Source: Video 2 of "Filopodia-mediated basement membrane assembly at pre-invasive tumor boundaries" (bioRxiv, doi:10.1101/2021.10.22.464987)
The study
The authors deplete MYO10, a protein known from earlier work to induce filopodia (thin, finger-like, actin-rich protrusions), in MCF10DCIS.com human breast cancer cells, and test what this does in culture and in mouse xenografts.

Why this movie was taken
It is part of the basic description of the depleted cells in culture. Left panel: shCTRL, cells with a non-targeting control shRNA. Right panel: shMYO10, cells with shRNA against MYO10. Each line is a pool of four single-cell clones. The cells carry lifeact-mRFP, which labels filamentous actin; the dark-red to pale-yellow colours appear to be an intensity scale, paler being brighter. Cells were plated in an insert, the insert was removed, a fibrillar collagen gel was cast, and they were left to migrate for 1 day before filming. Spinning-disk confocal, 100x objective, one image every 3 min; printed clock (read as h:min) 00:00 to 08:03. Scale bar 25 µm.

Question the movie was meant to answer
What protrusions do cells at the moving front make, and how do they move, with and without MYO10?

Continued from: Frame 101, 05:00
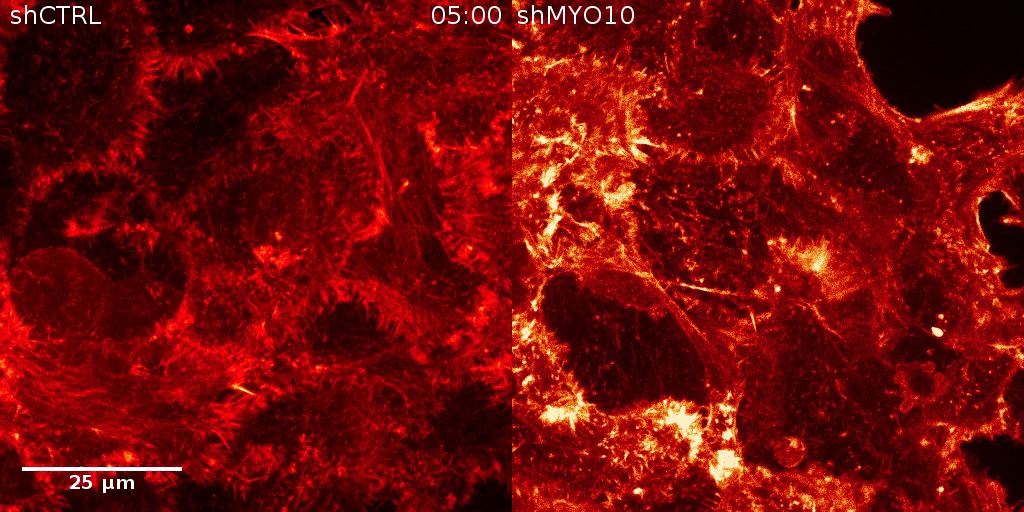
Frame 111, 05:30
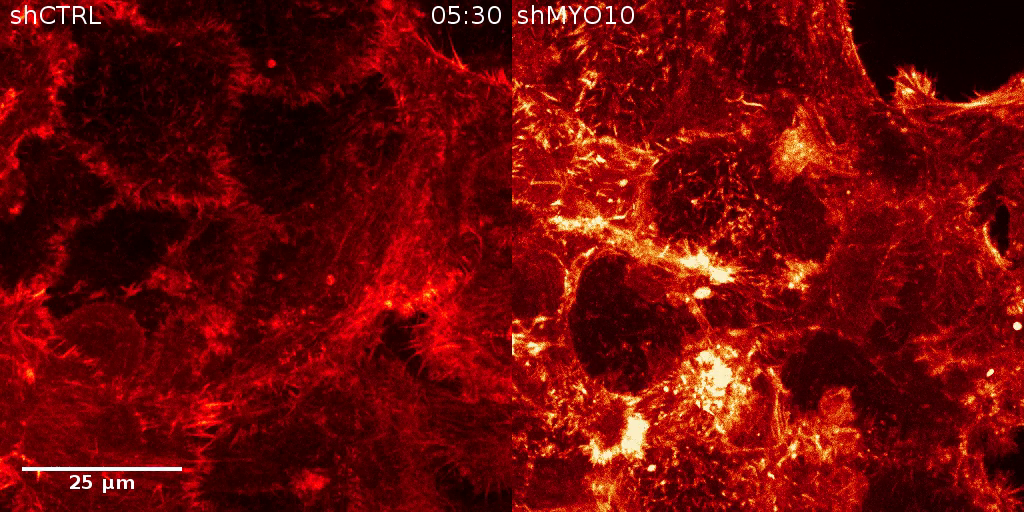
The control followers move in concert while neighbouring borders stay put. Two actin-poor regions and the spiky border between them shift roughly 10–15 µm toward the former front, whereas the lower fringed border barely moves, so this is not simply field drift. From about 05:21, parallel bundles converge on an actin-rich patch beside a dark space that is narrowing but still open, suggesting contraction next to local spreading.

The MYO10-depleted cells fire brief actin bursts. The patch noted at 05:00 becomes a crescent, travels about 10 µm farther and fades by 05:21, favouring a wave of assembly and disassembly. Two bursts inside actin-poor regions by 05:09 fade within minutes. At 05:15 a ring forms at the end of the long bundles, becomes dense patches, and a bright band borders the rounded area by 05:30. That area narrows from about 26 to 17 µm as neighbouring actin encroaches.

At the free edge, a new spiky lobe rises about 5 µm from the nearly stationary concave arc, and the space between the protrusions shrinks to a slit.

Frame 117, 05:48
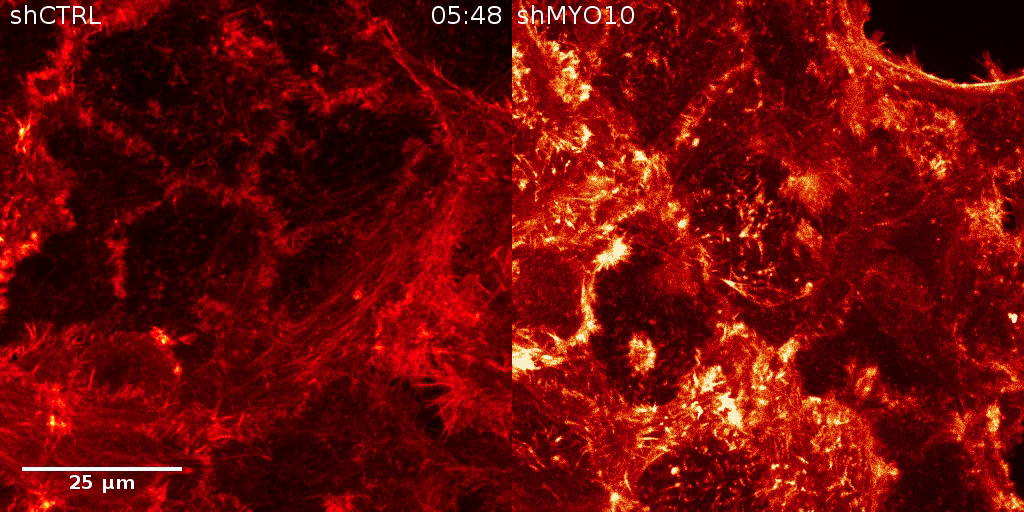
The control followers keep shifting together toward the former front: the spiky border between two actin-poor regions and the far side of the leading region move about 5–7 µm, and that border fades locally by 05:48. Below, long bundles stay aligned while the dense patch where they converged spreads into a spiky edge. The dark space beneath is displaced and narrowed rather than closed. Spreading, probably driven by actin assembly, thus follows the contracted-looking state.

The MYO10-depleted edge repeats its protrude-then-consolidate step. Its spiky lobe is absorbed by about 05:36, and the smooth, bundled arc settles about 3–6 µm ahead with only small spikes. The slit between the protrusions seals by 05:42, leaving an actin-rich patch where the edges met.

Inside, the bright band breaks into patches and then thin curved bundles, while a new actin burst appears in the rounded area by 05:45. That area's narrowing stalls and part of its rim blurs. Short, rung-like spikes line a neighbouring border, so fine projections still form despite depletion.

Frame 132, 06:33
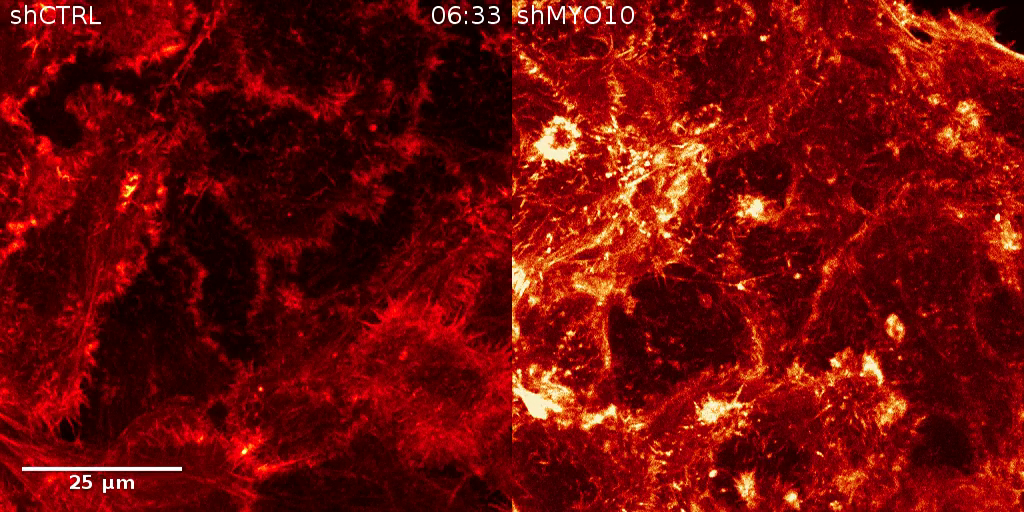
The control followers spread over one another toward the former front. One that enters from behind pushes its spiky forward border about 10–13 µm across an actin-poor neighbour by 06:09, and by 06:21 a long bundle lies just behind its fringe, so contraction may now be bracing protrusion there. Ahead, the dense, bundled patch spreads into a broad, spike-fringed cell region by 06:12, and the dark space beneath it narrows and is nearly gone by 06:24. Another actin-poor area is exposed farther back by 06:33.

The MYO10-depleted free edge takes its largest recent step. Its smooth arc waits until about 06:03, then creeps forward roughly 3 µm as a spiky lobe grows from it. By 06:33 a bundled edge lies about 8–10 µm ahead, leaving small dark pockets behind, as if lobes bridged the concavity before consolidating.

Inside, scattered actin condenses into parallel bundles, then disperses. The rounded area widens from about 13 to 22 µm between 06:24 and 06:33, reversing its narrowing, and a bright actin ring appears late; a circular ruffle or adhesion rosette is possible.

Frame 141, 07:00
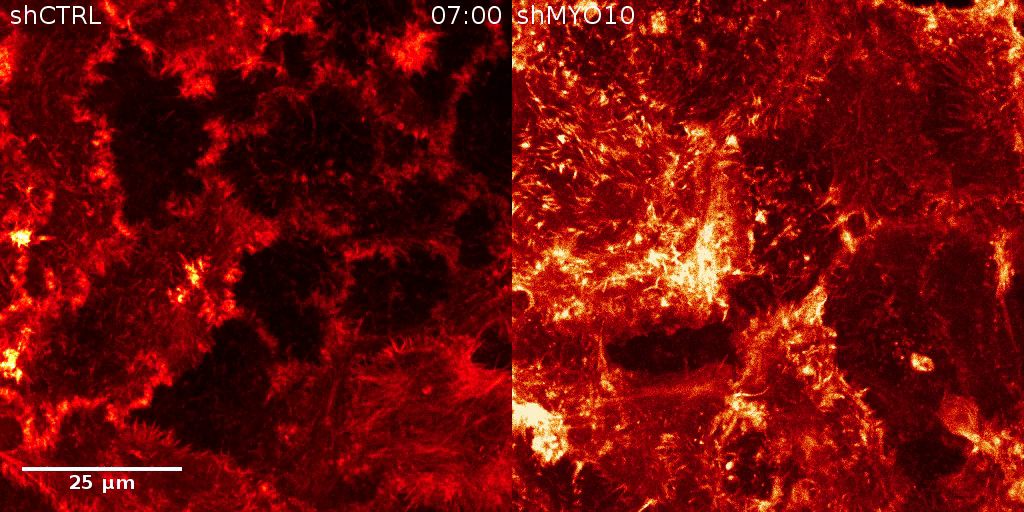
The control followers crawl as whole cells, not just edges. The spike-fringed cell noted at 06:33 carries its leading border about 15 µm over an actin-poor neighbour. Its tail thins to a narrow neck by 06:48 and is pulled in by 06:54, and its long bundle fades. Actin assembly in front with contraction and release behind would explain this. A compact actin patch travels with the cell throughout. The dark gap behind enlarges to about 15 by 25 µm but contains faint puncta, so much of it is probably actin-poor cell being uncovered. Another cell's spiky edge follows about 10 µm.

The MYO10-depleted front has now almost filled the field, so its edge can no longer be followed well. Inside, the actin ring breaks up by 06:42, so it was short-lived, which fits a circular ruffle. Dense actin then gathers into an angular band while the rounded area, still about 20 µm wide, flattens from about 21 to 9 µm. Beside it, an actin burst at 06:42 gives way to a spreading, short-spiked border.

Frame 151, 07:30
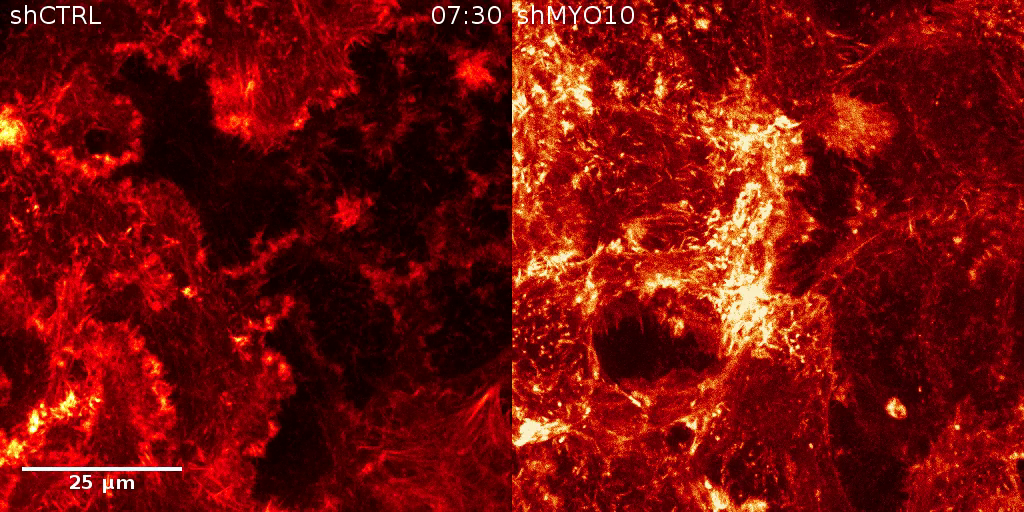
The control followers crawl in file, each spreading over or under the next. The spike-fringed cell that pulled in its tail carries its border about 13–16 µm across the dark area beside it, and its compact actin patch moves about 12 µm with it. Behind it, from about 07:15, a second cell fans out a spiky edge that covers roughly 10 µm of the first cell's rear in 15 minutes. Another cell, farther back along the sheet, advances a broad spiky lobe about 12 µm, while the cell with long bundles stays nearly in place. Each cell therefore probably drives its own spreading by actin assembly.

The MYO10-depleted cells first form a bright actin ring about 10 µm across in their angular band, at 07:12–07:18; it then merges into one dense column by 07:24, which shifts about 7 µm toward the former front. A circular ruffle joining assembly along a cell overlap, or contraction, could explain this. The flattened, actin-poor area reopens only slightly, from about 9 to 11 µm, and an actin burst inside it from 07:21 is gone by 07:30. A fan-like patch about 12 µm wide appears elsewhere at 07:30, so rapid actin assembly persists despite depletion.

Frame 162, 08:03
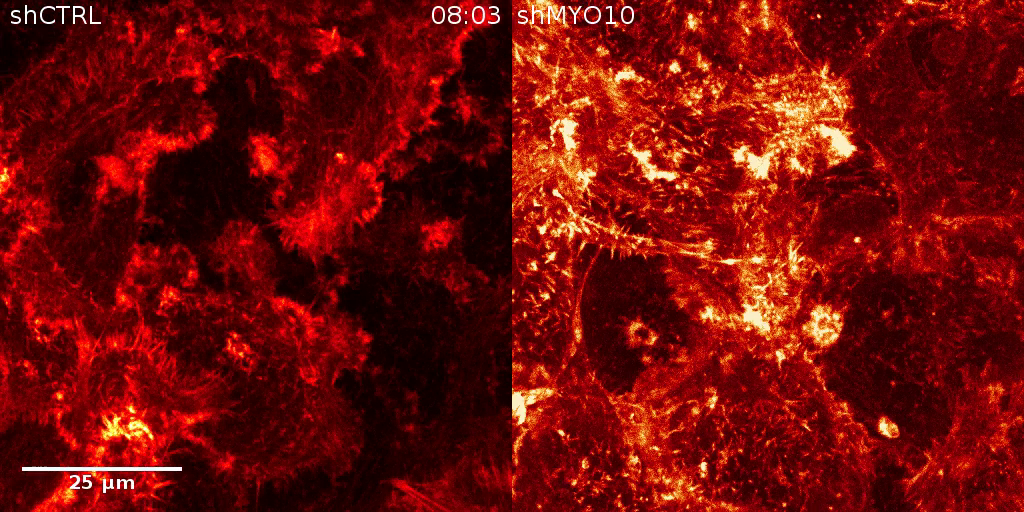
The control followers spread, meet and part within half an hour. The upper spiky cell drives its border about 16 µm over the dark area, while the small ring beside it opens into a broad, fringed cell region by 07:42, with an actin patch flaring inside it until about 07:51. Their edges come within roughly 4 µm, then lie about 15 µm apart by 07:57, with faint fibres in between, so an actin-poor cell is probably being uncovered.

The MYO10-depleted cells split their dense column into two foci by 07:48. The upper becomes a rosette by 07:57, then fragments; rings elsewhere last only minutes. The fan-like patch travels about 19 µm in 18 minutes and then fades, favouring a wave of assembly. A straight bundle, now fringed with short spikes, forms over the rounded area, which heightens to about 20 µm.

Overall, depletion leaves crawling, contraction-like remodelling and short spikes possible. The clearest contrast was early: a spiky, broad control advance against uneven, lobed outgrowth. One field each cannot assign that to MYO10.

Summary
These breast cancer cells advance as a sheet by coupling actin-driven protrusion to adhesion and, probably, contraction, while followers crawl over or under one another. The control front, fringed with fine, actin-rich spikes, advances broadly, about 30 µm by 01:03, and largely leaves the field by 02:06. The sheet behind it keeps flowing, not only toward the front but also sideways along it, roughly 100 µm over the movie (some shared drift is possible). Its followers keep spreading spiky edges across actin-poor neighbours. Rounded actin-poor areas appear, tighten and refill within tens of minutes (02:48–04:21), and one follower pulls in its tail while its front advances (06:33–07:00).

The MYO10-depleted front moves less evenly, about 5–10 µm at most sites by 01:03, and its sheet shows little sideways flow. It extends, withdraws and regrows lobed processes (00:00–03:39), while bundled concave edges barely advance. Later, lobes on one such edge are repeatedly followed by a smooth arc settling farther forward (04:00–04:36, 05:30–05:48, 06:03–06:33), so slow-moving edges are not permanently stalled. The sheet nearly fills the field by 07:00. Inside, actin bursts, rings and moving patches persist, so depletion leaves actin dynamic.

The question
Partly answered. Control cells make many fine spikes, probably filopodia, along a broadly advancing edge: about one spike of at least 1.2 µm per 10 µm of edge (00:00–01:21). MYO10-depleted cells carry about four to six times fewer, about 0.1–0.4 per 10 µm, and still as few until about 05:00. Instead they make longer smooth stretches and flat, lobed processes, more like lamellipodia or ruffles, which extend and retract locally while much of the edge lags (00:00–03:51). They can still form short spikes and move forward later (04:36, 06:33). This fits a shift from filopodia toward lamellipodium-like protrusion after MYO10 loss. However, the movie shows one field per line, the panels are scaled differently, spikes were counted but not followed one by one, and lifeact does not identify filopodia or lamellipodia by their molecules. The control front leaves early, so later comparison sets followers against a front. Cause, and any general difference in speed or persistence, remain unresolved.

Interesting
First, the depleted edge seems to move by lobes bridging a concavity, then a bundled arc re-forming ahead. This could be adhesion followed by contraction. I am fairly sure of the sequence, not the mechanism. Imaging paxillin and myosin-II, with local blebbistatin photo-inactivation or laser cutting of the arc, would test it.

Second, the control sheet slides along its own front while the depleted sheet hardly does. MYO10 could help neighbours move coherently, or this field could lie in a swirl or drift slightly. I am sure of the displacement, not of its cause. Fiducial beads in the gel and nuclear tracks from many fields and rescued cells would separate these.

Third, spiky follower edges overlap neighbours, and actin-poor areas close and reopen in both lines. In the control sheet, the rounded ones keep faint signal, whereas gaps where cells part (02:27, 03:51) fall to the level of empty space. The rounded areas are therefore probably cells being undercut by neighbours or lifting from the focal plane. I am confident of the borders' movement, unsure of the layering. Mosaic membrane labels, a nuclear marker and z-stacks would decide it.

